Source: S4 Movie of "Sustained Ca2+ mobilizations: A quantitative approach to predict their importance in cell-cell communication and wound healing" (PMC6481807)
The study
The authors scratch-wound confluent sheets of cultured human corneal limbal epithelial (HCLE) cells, film them live, and study calcium signals, communication between cells and cell movement after injury.

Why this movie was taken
It images calcium and cell outlines together in living cells near a scratch wound; no inhibitor or added agonist is mentioned. Fluo-3AM (cyan) is a calcium dye, brighter when calcium rises. CellMask Deep Red (Fire colour scale, purple through orange to yellow) stains the plasma membrane and is used to follow cell outlines. Single panel, confocal microscope, 40x oil objective. The caption gives one image every 5 s for 45 min after scratching; the file has 900 frames but only about 450 distinct ones, so the exact time span is unsure, as is the delay between scratch and first frame. No clock is printed, and the wound is not labelled in the frames. Scale bar 34 µm.

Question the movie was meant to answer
How do calcium signal, cell shape and cell position behave over time in cells near a scratch wound, and is there any relation between them?

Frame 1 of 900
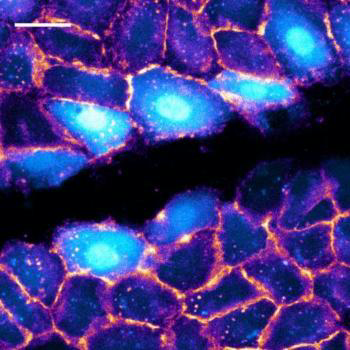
Corneal limbal epithelial cells form a cohesive sheet, joined by adhesive contacts, that seals the eye surface and closes gaps by crawling. In epithelia generally, scratching tears cells open and releases ATP. Purinergic receptors on the survivors then release calcium from the ER, and the signal can spread by diffusing ATP or through gap junctions. Calcium in turn can influence actomyosin contraction, adhesion and protrusion, so this experiment asks whether a cell's calcium history relates to how its shape and position change.

Two sheet margins face each other across a cell-free strip roughly one cell wide, almost certainly the scratch. Behind them the cells remain tightly packed, with CellMask strongest along shared borders; intracellular puncta are probably endocytosed membrane. Fluo-3 is high in a handful of cells, nearly all at or beside the margins, and strongest over their nuclei, where calcium entering through nuclear pores and dye behaviour may both contribute. Other margin cells are dim, so bordering the gap does not by itself guarantee high calcium. These bright cells may be signalling, or damaged and overloaded, or simply hold more dye; only changes over time can separate these. The margins are mostly smooth, with no broad lamellipodia evident yet, and migration cannot be judged from one frame.

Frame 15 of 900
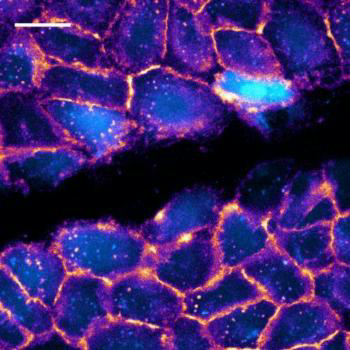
Most of the bright cells are clearing calcium on staggered schedules, so these were transients rather than heavy dye loading or sustained overload. Clearance isn't smooth, though. Fluo-3 dips within about 10–20 s in the large and narrow upper-margin cells and in the broad lower-margin cell, then rises again in all three together. The upper-right cell and two dimmer margin cells simply fall, which argues against a focus or illumination change. Cells on opposite margins don't touch here, so a diffusing cue such as ATP may time the rebound, or similar store-release cycles may have been started together by the scratch. The broad lower-margin cell then drops within seconds, followed by the large and triangular cells, probably as SERCA and plasma-membrane Ca²⁺-ATPases take over.

The narrow upper-margin cell alone keeps climbing past this rebound, as its tapered end pulls in and CellMask thickens around its ends. Calcium-driven actomyosin contraction could explain this, but so could strain opening calcium channels, or injury. The coupling is not universal: the other cells rebound and clear with little outline change, and a dim lower-margin cell gains membrane signal at its tip without a clear calcium rise. Neither margin has advanced noticeably.

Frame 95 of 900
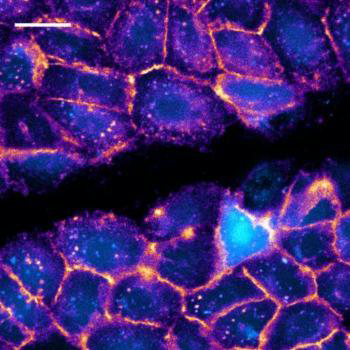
The narrow upper-margin cell clears its calcium, holding high at first and then dropping quickly. As calcium falls, the cell widens and its border extends toward the gap, while the CellMask thickening at its ends thins. This reversal argues against lethal injury and fits calcium-dependent actomyosin tension that relaxes, though the order of events doesn't prove cause.

Activity then shifts across the wound. The heart-shaped cell just behind the lower margin first pushes a small, speckled membrane projection between two margin cells toward the gap. Only afterwards does its Fluo-3 signal creep upward, and in the last 20–30 s it surges. Protrusion precedes the spike, so stretch-activated entry is possible, as is ATP acting on a sensitive cell; the slow ramp suggests a threshold being approached before stores release regeneratively. During the ramp, the small membrane-bounded space at its junction with the neighbouring margin cell pinches shut. Its notch was there before calcium rose, so it isn't a product of the spike. At the last moment only the cell across that junction begins, faintly, to brighten.

Several margin cells with low calcium also spread into the gap with diffuse, ruffled edges, so crawling doesn't need an ongoing large transient. The cell-free area shrinks by about an eighth over these four to five minutes.

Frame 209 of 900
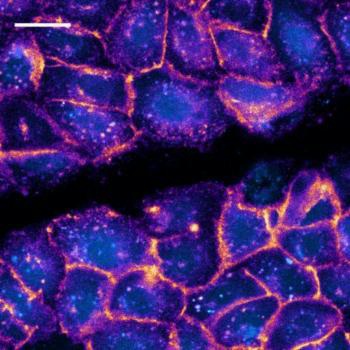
The heart-shaped cell passes its surge on. The cell across its wound-side junction brightens about 10 s later, first near the shared contact, peaks as the heart-shaped cell starts to fall, and clears within half a minute; other neighbours stay dim. That is local cell-to-cell spread over one contact, not a sheet-wide wave. Gap junctions or ATP released at the contact could carry it. In human corneal epithelial cells, blocking gap junctions or degrading ATP did not stop waves set off by membrane tears (PMC11023258), so the route is open.

The heart-shaped cell's notch flattens while calcium peaks and falls. Because the notch predates the spike, this is not simply a calcium contraction relaxing; the neighbours may also be changing their pull. The membrane-bounded space at the junction, closed during the surge, reopens a few minutes later, perhaps an intercellular pocket or a small protrusion.

Calcium then flickers in single cells. One just behind the heart-shaped cell fires for only about 10 s with no obvious outline change. The broad lower-margin cell and the large upper-margin cell show weak, brief rises, and a few others drift up and back over minutes.

The narrow upper-margin cell keeps remodelling, its sharp gap-facing border broadening into a diffuse CellMask band, probably ruffling or a thin sloping edge. The gap narrows by less than a tenth.

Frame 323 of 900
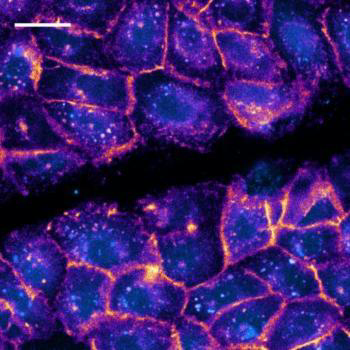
The heart-shaped cell resumes spreading toward the gap, well after its calcium spike ended and with Fluo-3 still low. Its sharp, concave gap-facing border becomes a broad, speckled CellMask fringe that advances roughly 6 µm, the projection beside it widens, and its nucleus follows by about 2 µm, so the cell body is moving as well as the edge. This probably reflects actin-driven ruffling or a thin lamella, sustained without a large calcium rise. The dim, rounded cell loses ground as the fringe advances, so it may be pushed aside or overlapped.

The compartment at its junction with the neighbouring margin cell lengthens into a wedge bounded by two strong membranes. That fits a growing intercellular cleft or a finger of cytoplasm wedging in, more than a passing fold; one optical plane can't tell which.

Calcium signalling also continues away from the wound. A cell about three rows behind the lower margin fires midway through the interval: Fluo-3 rises within seconds, then decays slowly over about two minutes, while its neighbours stay dim and its outline barely changes. The slow decay suggests prolonged release or entry rather than one quick puff.

Across the wound, the narrow upper-margin cell rounds out further and its CellMask band becomes patchier, perhaps through ruffling or endocytosis. The gap remains wide.

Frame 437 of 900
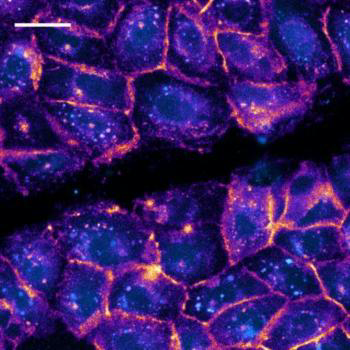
The heart-shaped cell keeps spreading with Fluo-3 low: its front gains another 5 µm or so and its nucleus follows. Remodelling now reaches its side as well. Its border with the neighbouring margin cell toward the middle of the wound changes from a sharp CellMask line to a weaker, speckled band. The contact is probably tilting or overlapping, or membrane is being internalised; softer staining alone doesn't show weaker adhesion. On its other side, the wedge persists between two strong membranes, so it is a stable structure rather than a passing fold. The dim, rounded cell still occupies only a narrow space above.

Across the wound, the narrow upper-margin cell holds its ground. Its CellMask gathers into a more compact band, but its outer edge doesn't pull back and creeps slightly outward on one side, so this is reorganised membrane rather than retraction. The large margin cell beside it keeps a folded, probably ruffling edge.

Calcium is quiet for almost the whole interval. In the last half-minute or so, a cell at the far end of the lower margin begins to brighten, together with a small oval region, probably a nucleus, in the margin cell beyond the wedge. The gap stays open, narrowing only a few percent.

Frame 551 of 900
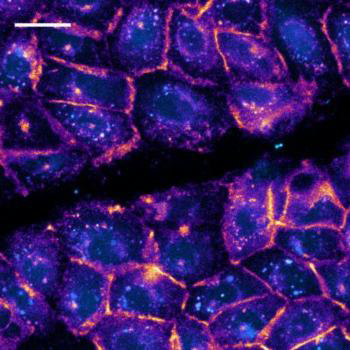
A cell at the far end of the lower margin now oscillates: Fluo-3 spikes again and again, about every 30–55 s, falling back to baseline each time. This is the clearest repetitive signalling so far, and it is confined to that cell and one companion. The oval, probably nuclear, region of the margin cell beyond the wedge spikes almost in step with it for the first four cycles, then less often and out of step, while the rest of the sheet shows no such rhythm. IP3-driven release and SERCA refilling could set the pace, and the early coordination hints at a shared cue such as ATP. In other HCLE cultures, small groups of near-wound cells fire repeatedly in a late response linked to P2X7 and pannexin-1, though over minutes (PMC10778404). The cell three rows behind the lower margin also fires a second time, early in the interval.

The heart-shaped cell creeps on with low Fluo-3 but is slowing: its front gains only about 2–3 µm as its nucleus keeps following. Its fringe closes over the flank of the dim, rounded cell early in the interval, and puncta stand out around its nucleus, perhaps recycling membrane. The wedge stays anchored.

Across the wound, the large margin cell's arc-like folds break up into a patchy fringe without clear advance.

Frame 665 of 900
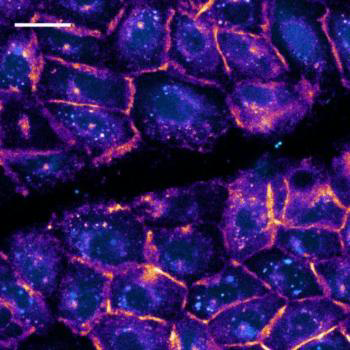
Repetitive signalling fades at the far end of the lower margin. The oscillating cell goes on spiking at similar intervals, but each spike becomes smaller, as if stores or the stimulus were running down, while its CellMask signal grows. Its companion beyond the wedge fires once more early on and then stops.

The broad lower-margin cell, one of the cells bright at the start, fires again midway through the interval. Fluo-3 rises across its cell body, most clearly over the nucleus, stays up for about a minute, then returns to baseline, while adjoining cells stay dim. A one-cell rise argues against a focus shift or a gap-junctional wave. ER release triggered by residual ATP, or mechanosensitive entry, could produce it. The cell shows no contraction like that of the narrow upper-margin cell, and its speckled gap-facing fringe extends only slightly, too gradually to tie to the transient. Late on, the large upper-margin cell shows a fainter rise. A modest transient therefore need not visibly change a cell's shape.

Nearby, the tapered projection between the margin cells narrows and the border of the cell beside it grows more distinct, probably through local contact remodelling. The heart-shaped cell keeps its fringe and wedge with low calcium and little further advance, and the gap stays open.

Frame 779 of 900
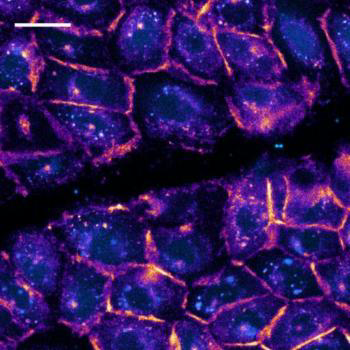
The sheet settles into low-calcium, local edge remodelling. The oscillating cell at the far end of the lower margin gives a few more small spikes early in the interval, then its rhythm dies away; no other cell shows a clear transient, and the two margins remain about as far apart. That cell's CellMask signal keeps rising after its calcium quietens, so membrane is probably piling up there, or the cell is moving into the focal plane.

The large upper-margin cell gradually reorganises its front. Its speckled fringe resolves into a thin CellMask rim, set off from the puncta-rich cytoplasm by a dimmer strip. This probably reflects a thin lamella with a small ruffle at its tip, although the rim gains almost no ground. A fine strand still spans toward the narrow cell beside it, perhaps a remaining membrane tether.

The heart-shaped cell's fringe and the wedge beside it hold their form, and its nucleus has stopped advancing, so its spreading has largely stalled. Farther along the lower margin, the tapered projection between cells thins further, consistent with continuing contact remodelling. Low calcium therefore accompanies both spreading and stalling, so calcium level at a given moment doesn't predict edge behaviour here.

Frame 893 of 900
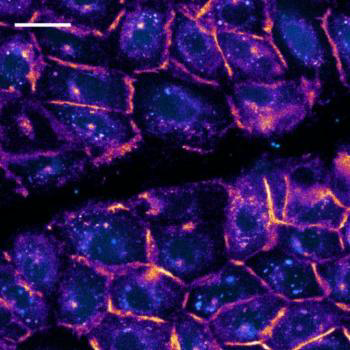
The sheet ends this stretch still at low calcium, with no clear Fluo-3 transient, while individual contacts keep remodelling and the gap stays open. The wedge beside the heart-shaped cell gradually widens at its gap-facing end: the membrane on that cell's side tilts toward the cell, while the junction at the base holds. This fits a cleft opening, or a neighbour's cytoplasm pressing in, around a stable adhesion.

Across the wound, the large margin cell's CellMask rim shortens into an isolated fragment. Its thin lamella has probably partly collapsed or left the focal plane, so the rim was not the start of sustained advance. Behind the broad lower-margin cell, one border softens into speckles while another looks more continuous, suggesting contacts tilting or exchanging membrane.

Overall, the clearest match between calcium and shape was the early contraction and relaxation of the narrow upper-margin cell. The heart-shaped cell's spike passed to a neighbour but came after its protrusion began, later single transients brought no contraction, and the oscillating cell at the far end of the lower margin fired many times while the margins barely moved. Slow edge motion went on at low calcium. The link is therefore cell-specific, and correlation alone cannot establish cause.

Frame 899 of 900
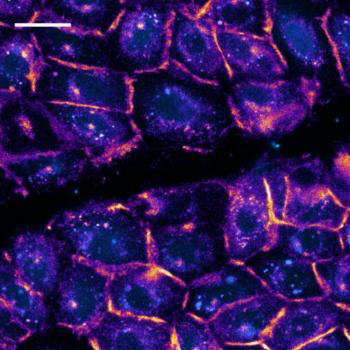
The sheet doesn't visibly change over these last few frames. No cell fires a calcium transient, both margins hold their position, and the wedge beside the heart-shaped cell keeps its two strong membranes and its anchored base. The interval covers only seconds, so this stillness fits edge remodelling that is much slower than the early calcium spikes, and it doesn't mean the cells have stopped moving.

Several cells behind the lower margin contain discrete Fluo-3 spots that stay steady in place and brightness. Local calcium release would normally flicker, so these are probably dye trapped in vesicles or other organelles, and they shouldn't be counted as signalling.

The movie ends with living, low-calcium cells and an open gap. Whether calcium drives the early shape changes, or strain triggers the calcium, would need chelators, purinergic blockers or myosin inhibitors to resolve.

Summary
Wounded corneal epithelial sheets combine brief, repeated calcium signals with slower remodelling of membrane, cytoskeleton and contacts. At the start, several cells at or beside both margins have high Fluo-3. Three, on opposite margins, dip and rebound together within half a minute (frames 1–15); most then clear, probably by SERCA and plasma-membrane pumps. The narrow upper-margin cell climbs on and contracts, then relaxes and widens as calcium falls (by frame 95, about 4–5 min). The heart-shaped cell behind the lower margin surges near frame 95, and the cell across its junction follows about 10 s later. Single cells then fire now and again, one of them three rows back, twice (near frames 267 and 455). From about frame 433 to 700 (18–35 min), a cell at the far end of the lower margin oscillates every 30–55 s with fading spikes. Meanwhile the heart-shaped cell, at low calcium, advances its front about 14 µm and its nucleus about 5 µm (frames 209–551), then stalls. The cell-free area shrinks by about a quarter, mostly by frame 437, but is still open at frame 899 (about 37–45 min). Times are counted from the first image, not the scratch.

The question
The movie answers this partly. Calcium is high early near the wound, then mostly low with single-cell transients, one passage between neighbours (frames 93–107) and one sustained oscillation (433–700). Shape follows calcium most clearly in the narrow upper-margin cell, which contracts and relaxes (1–95). In the heart-shaped cell the notch flattens during the spike, but it was there before calcium rose, and protrusion began first. Other cells clear calcium, or fire late, with little shape change. Position changes slowly and continues at low calcium (209–551), and the oscillation brings no obvious advance. So the relation is cell-specific and looser for movement than for shape. Cause, and any effect lasting beyond a spike, remain untested.

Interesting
1. The cell at the far end of the lower margin oscillates, and a region of the margin cell beyond the wedge spikes nearly in step for four cycles before drifting out of step (frames 433–570). A shared cue such as ATP might couple them briefly, or the match could be chance. The rhythm is certain, the coupling is not. Image a wider field at faster rate, with and without P2X7 or pannexin-1 block.

2. The heart-shaped cell protrudes first, its calcium ramps slowly and then surges, and the neighbour across one contact fires about 10 s later (frames 15–107). Strain might trigger entry, and gap junctions or local ATP might pass it on. The order is fairly certain, the mechanism a guess. Pull on single second-row cells with a micropipette, with Piezo1, gap-junction or P2 block.

3. The space at that contact closes as calcium ramps, reopens after the spike (frames 47–161), and grows into a wedge with a fixed base (323–899). Calcium-dependent tension might shut it, or it may leave the focal plane. The sequence is clear, the structure uncertain. Take z-stacks with labelled E-cadherin and an extracellular dye, then ablate the base.

